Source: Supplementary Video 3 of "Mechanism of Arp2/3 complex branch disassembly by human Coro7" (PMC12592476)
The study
The authors use purified proteins, cryo-EM and cultured cells to ask how human Coro7, a coronin with two β-propeller domains and a C-terminal CA region, acts on the Arp2/3 complex, which makes a new (branch, or daughter) actin filament grow from the side of an existing (mother) filament.

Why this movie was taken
It is the full-length Coro7 condition in a series that also includes no Coro7 and truncated Coro7. There are no cells: rabbit muscle actin filaments, grown from biotinylated seeds held on the coverslip of a microfluidic flow cell, were branched with Arp2/3 complex and N-WASP WCA, and then given Coro7. Imaging is by TIRF, in one panel. Actin is fluorescently labelled; magenta and cyan are presumably mother filaments and branches, but the paper does not give the colour key. Branches align with the buffer flow. At 300 s the flow rises from 25 to 200 µL/min, raising the estimated force on a 2 µm branch from about 0.05 to 0.45 pN. Frames are 33 s apart, 0 to 495 s. Scale bar 2 µm.

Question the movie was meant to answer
With full-length Coro7 present, what happens to the branches over time, before and after the flow is raised?

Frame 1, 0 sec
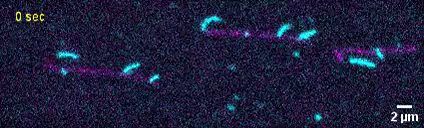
The system is a minimal branched actin network. Three mother filaments, grown from seeds held on the coverslip, carry daughter filaments, each presumably joined to its mother by one Arp2/3 complex. From other work, WCA switches the complex on at the mother's side, and Arp2 and Arp3 then serve as the first two subunits of a daughter growing at roughly 70°. That junction is the weak link: ATP hydrolysis and phosphate release in the complex, pulling force, and proteins such as GMF or cofilin all promote debranching, whereas cortactin stabilises it. The experiment asks which way full-length Coro7 pushes the balance, first under slight drag and then under about nine times more. A failed junction should release its whole daughter into the flow at once, while depolymerisation would shorten it gradually.

At the start the network is well branched. I count eight clear daughters, three each on two mothers and two on the third, taking the brighter, shorter filaments as branches. One rises from its mother and curves over, as expected of a flexible filament anchored at its base and bent by flow. Two others lie alongside their mothers with no resolved junction, so their attachment is inferred. A very short filament, under 1 µm, touches the side of the first mother near its upstream end and is a probable ninth daughter; two point-like spots, one on each of the other mothers, could be shorter ones still. Spots lying away from any mother may be short filaments or surface-bound actin.

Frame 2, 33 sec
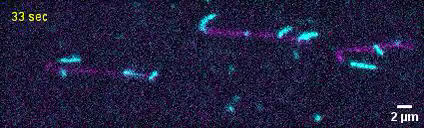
No junction has failed in this first half minute: all eight daughters are still present at about their original lengths, so the interval shows neither debranching nor clear depolymerisation. What changes is their posture. On the first mother, the daughter nearer the downstream end has swung from a slant to lie almost along its mother, and the strongly curved daughter on the second mother has opened its arch somewhat. Both keep their bases in place, as expected if thermal motion and weak drag move a flexible filament about a junction that holds.

The two daughters with unresolved junctions also stay, one drifting closer to its mother and the other a little farther away. Being displaced without being carried off fits a tether at one end, although separate attachment to the surface is not excluded. At roughly 0.05 pN, survival over 33 s is compatible with Coro7 stabilising the junctions, but also with slow debranching that has not yet had time to show.

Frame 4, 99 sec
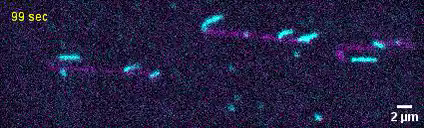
Every clear junction still holds at about 1.6 min: all eight bright segments remain, at similar lengths, so neither debranching nor clear depolymerisation has begun under the weak drag. The daughters are moving rather than failing. On the first mother, the inner of the two downstream daughters, which lay along its mother at 33 and 66 s, has lifted off again to the side it started on while its upstream end stayed put. The middle daughter on the second mother steepened at 66 s and then settled back, and the third mother's short daughter has flattened to about 20°. Such reversible swings about a fixed end fit thermal motion of a tethered filament, and argue that these daughters are not stuck flat to the glass.

The longest segments on the first and third mothers still show no bright junction. On the third mother a dim hook of mother-labelled actin runs from the mother's upstream end toward the start of the long segment. Probably that daughter began growing before the labelled actin was exchanged, so its base is dim; a filament held by its own seed is the alternative. Persistence is compatible with Coro7 stabilising the junctions, but needs the no-Coro7 comparison.

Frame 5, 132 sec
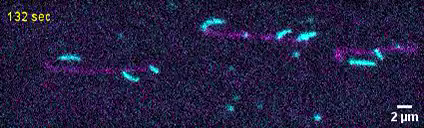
The network has probably lost its first daughter by 2.2 min. The very short filament on the side of the first mother's upstream end, under 1 µm long, held its place and its steep tilt through 99 s and is now gone, while the mother beside it remains. Whole loss in one interval fits a failed Arp2/3 junction. With no resolved junction, an unbound fragment leaving or moving out of the TIRF field remains possible.

The eight clear daughters all persist at similar lengths, without clear depolymerisation. Three short ones pivot. On the first mother, both downstream daughters have swung across to the mother's other side, and the mother's downstream end has itself swung about 1 µm sideways. On the third mother, the short daughter has steepened back to about 50°, close to its starting posture, with its upstream end still on the mother. That is nearer the roughly 70° expected of an Arp2/3 junction than the flattened posture at 99 s, so it strengthens the case for a true branch. The side-switching probably reflects thermal rotation about the mother's axis, through twist of a mother held only at its seed, plus some flexing at the junction.

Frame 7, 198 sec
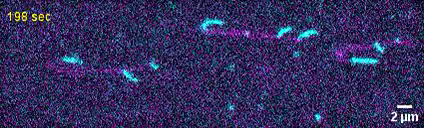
The eight clear junctions are still holding at 3.3 min. All eight bright segments persist at similar lengths, so under weak drag neither their debranching nor clear shortening has begun. The mothers look fainter in this noisier frame, which should not be read as depolymerisation.

The third mother gives the best test of attachment so far. By 165 s its downstream stretch had swung sideways by roughly 1 µm while its upstream end moved much less, and the base of the short daughter moved with it, as did a small spot farther downstream. That shared motion is strong evidence for a real junction on the daughter, and the spot may be a very short branch. The long segment beside this mother hardly moved as the gap between them widened. It is therefore not joined to the swinging stretch; the dim hook at the mother's anchored end, which also stays in place and points to the segment's start, probably carries its junction.

Coro7 stabilising the junctions remains compatible with this, but the stronger test begins at 300 s.

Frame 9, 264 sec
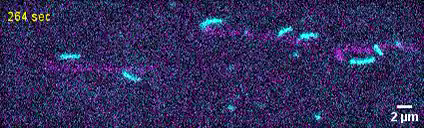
The first of the eight clear junctions appears to have failed, still under weak drag. The outermost daughter on the first mother, present at 198 s, is gone by 231 s and still absent at 264 s. It vanished whole, with no shortening stage or visible stub, while its mother still reaches about the same downstream point. That fits release at the Arp2/3 junction better than depolymerisation or a break in the mother. The daughter was only about 1-1.5 µm long, so drag on it was probably below 0.05 pN, suggesting largely spontaneous dissociation, perhaps after the complex had aged to its ADP state; in other work mammalian ADP junctions dissociate about 30 times faster than phosphate-bound ones (PMC13348673). A swing out of the TIRF field is less likely after two absences.

The other seven segments persist. The second mother's middle daughter looked dimmer and slightly shorter at 231 s but recovered, so it probably tilted out of the field. Coro7 therefore does not make every junction permanent, but this loss, with the probable earlier one of a very short daughter on the same mother, cannot show whether it slows or speeds debranching.

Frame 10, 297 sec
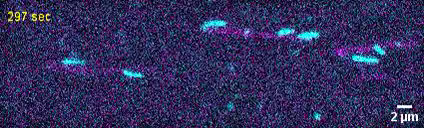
The seven remaining clear daughters are all still held, but the whole system now looks as though it is under more tension. Daughters on all three mothers turn toward the flow in the same interval: the first mother's daughter flattens from about 26° to 13°, the second's middle daughter from about 29° to 11°, and the third mother's short daughter from about 54° to 35°. The hook at that mother's upstream end is drawn in toward its mother, and the long daughter it points to shifts the same way, as if the two were one filament. Some daughters reached similar angles singly before, but a shared change suggests rising drag rather than thermal motion. The clock reads just before the nominal 300 s switch, so the pump may already have been ramping up, but one frame cannot prove it, and the third mother still slants across the flow as before.

The three long upstream segments also lie a few tenths of a micrometre farther downstream than at 264 s without being swept off, as expected of tethered filaments. A small spot below the second mother dims but is still detectable, so it is not a loss. Survival at the higher force is still to be tested.

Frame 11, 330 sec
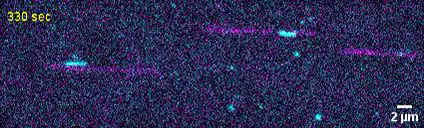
The junctions are now failing together: five of the seven remaining clear daughters detach in the first half minute at high flow. The first mother loses its downstream daughter, the second its upstream and outermost ones, and the third both of its own. The point-like spot midway along the second mother, which had moved with that mother, goes too and may have been a very short branch. Only the first mother's upstream segment and the second's middle daughter remain. All three mothers survive, drawn straight and into line with the flow, probably held nearer the glass by stronger drag. Loss of whole daughters from intact mothers fits force-driven debranching, not depolymerisation or severing, although the releases themselves fall between frames.

The third mother's hook disappears along with the long daughter beside it, and labelled signal in that upstream stretch falls by about half, although the mother's downstream end hardly advances. The hook was therefore probably the dim base of that daughter, carried off with it, rather than slack in the mother pulled straight.

One clear loss in almost 300 s, plus one probable short one, against five in 33 s suggests that roughly nine times more force speeds dissociation steeply here. Coro7 clearly does not make these junctions force-proof; whether it weakens them needs the no-Coro7 comparison.

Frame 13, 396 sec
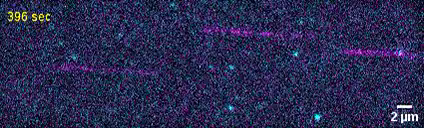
Debranching is now complete for the resolvable daughters: the last two, the first mother's upstream segment and the second's middle daughter, are both gone by 363 s and still absent at 396 s. All seven clear daughters that entered the high-flow phase were therefore lost within about a minute, against one clear and one probable very short daughter in nearly 300 s of weak drag. Each disappeared whole between frames, while all three mothers still span roughly their former lengths, with only patchy flicker. That again points to Arp2/3 junctions giving way. Bleaching is unlikely, since isolated spots in the same channel persist.

The first mother's upstream segment left without its mother, as expected of a branch. The faint spot left near its former place sits more than 1 µm off the mother and stayed still at 330 s when the segment had moved inward, so it is probably surface-bound actin and not a stub.

The small spot on the third mother remains. If it is a very short branch, its survival would fit drag scaling with length, but it could be bound actin. With full-length Coro7 present these junctions do not last under load; whether Coro7 weakens or partly protects them still requires the no-Coro7 control.

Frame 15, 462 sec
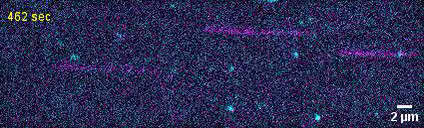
The system has settled into a stripped state: the three mothers remain anchored and no daughter reappears on them through 462 s. Nothing regrows at the vacated sites, so the losses were lasting rather than brief excursions from the TIRF field, and there is no visible rebranching under this flow.

The mothers keep roughly their former lengths, with only flickering faintness. They are about 11-15 µm long, so if drag scales with length, their anchored ends probably carry 2.5-3.5 pN, several times the load on a 2 µm branch. Actin-actin contacts and the seed's biotin link bear this, whereas the Arp2/3 junctions failed under far less. Coro7 therefore shows no obvious severing or rapid depolymerising activity here.

The spot on the third mother has now held its place for over two minutes of high flow. A very short branch feeling little drag remains possible, but so does actin stuck to the filament.

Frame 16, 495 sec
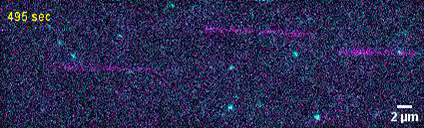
The stripped state simply holds over this last interval: all three mothers stay anchored and aligned with the flow, and no daughter returns. A faint stretch midway along the second mother is probably not a severing event, because a cut downstream piece would have been swept away, yet that piece is still in line, and the same stretch was faint at 396 s and then recovered. The spot on the third mother remains, undimmed, so its nature stays unresolved.

Over the whole movie, the system lost one clear daughter and probably one very short one in nearly 300 s of weak drag, then the other seven clear daughters within about a minute of strong drag, each whole and from a surviving mother. With full-length Coro7, the Arp2/3 junction is therefore the part that gives way, and load speeds its failure. Within this movie alone, Coro7's own share cannot be separated from that of load: without it these junctions might fail faster or slower. Only the no-Coro7 and truncated conditions can show whether Coro7 stabilises or weakens them.

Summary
Each branch is a daughter filament held to its mother by one Arp2/3 complex, and buffer flow pulls on that junction. At 0 s three anchored mothers carry eight clear daughters and a probable ninth under 1 µm long. Under weak drag the daughters pivot, and some switch sides of their mothers, while their bases hold. At 165 s the short daughter on the third mother moves with its mother's swinging stretch, the best evidence of a real junction. The very short filament on the first mother is lost between 99 and 132 s and that mother's outermost daughter between 198 and 231 s. At 297 s daughters on all three mothers turn toward the flow, as expected of rising drag. Five of the seven remaining clear daughters, and a point-like spot on the second mother, are gone by 330 s, and the last two daughters by 363 s. Each disappears whole while its mother keeps roughly its length, which fits failure at the Arp2/3 junction rather than gradual depolymerisation or severing of mothers. The bare mothers persist to 495 s without visible rebranching.

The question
With full-length Coro7, most branches survive weak flow and all clear ones dissociate soon after flow is raised. Seven of eight remain at 264 and 297 s, two at 330 s and none by 363 s, with 396 to 495 s confirming lasting loss. The movie answers clearly what happens to these branches, but only partly how fast, because there are eight branches, 33 s sampling and a few inferred attachments. Coro7's own effect shows only against the companion movies. Without Coro7, the same rise in flow leaves several daughters attached more than 1,200 s later, and its caption lists losses 66, 593 and 998 s after the rise. With β1β2, which lacks CA, three of seven remain after about 1,270 s; with β2CA, all clear branches are gone within 280 s; with CA alone, one of two lasts about 850 s. Full-length Coro7 therefore probably speeds failure under load, and β2 joined to CA seems to matter most. One small field per condition, possibly unequal branch ages and an unmarked time of Coro7 arrival keep this from being a rate measurement.

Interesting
Longer branches were not lost first. The two shortest daughters left under weak drag, and a roughly 2.5-3 µm one outlasted the third mother's short daughter at high flow. Junctions may differ in nucleotide state or Coro7 occupancy, or this may be chance. Confidence is low. Labelled Coro7, and ADP-BeFx to mimic the ADP-Pi state, which makes mammalian junctions about 30 times more stable (PMC13348673), could test it.

Two daughters swung across their mother by 132 s. Mothers probably twist about their seed, with some flexing at the junction, which could vary junction loading. The motion is clear, its cause moderately so. Faster imaging with mothers held at several points would separate them.

No branch regrew after loss. In other work, Arp2/3 stays on the mother after most debranching and renucleates a branch if actin monomers are supplied, whereas GMF prevents this (PMC10816697). Here the complex may have left, as with GMF, or free actin may have been lacking. The absence is clear, its meaning uncertain. Labelled Arp2/3, with actin monomers supplied after debranching, would tell.

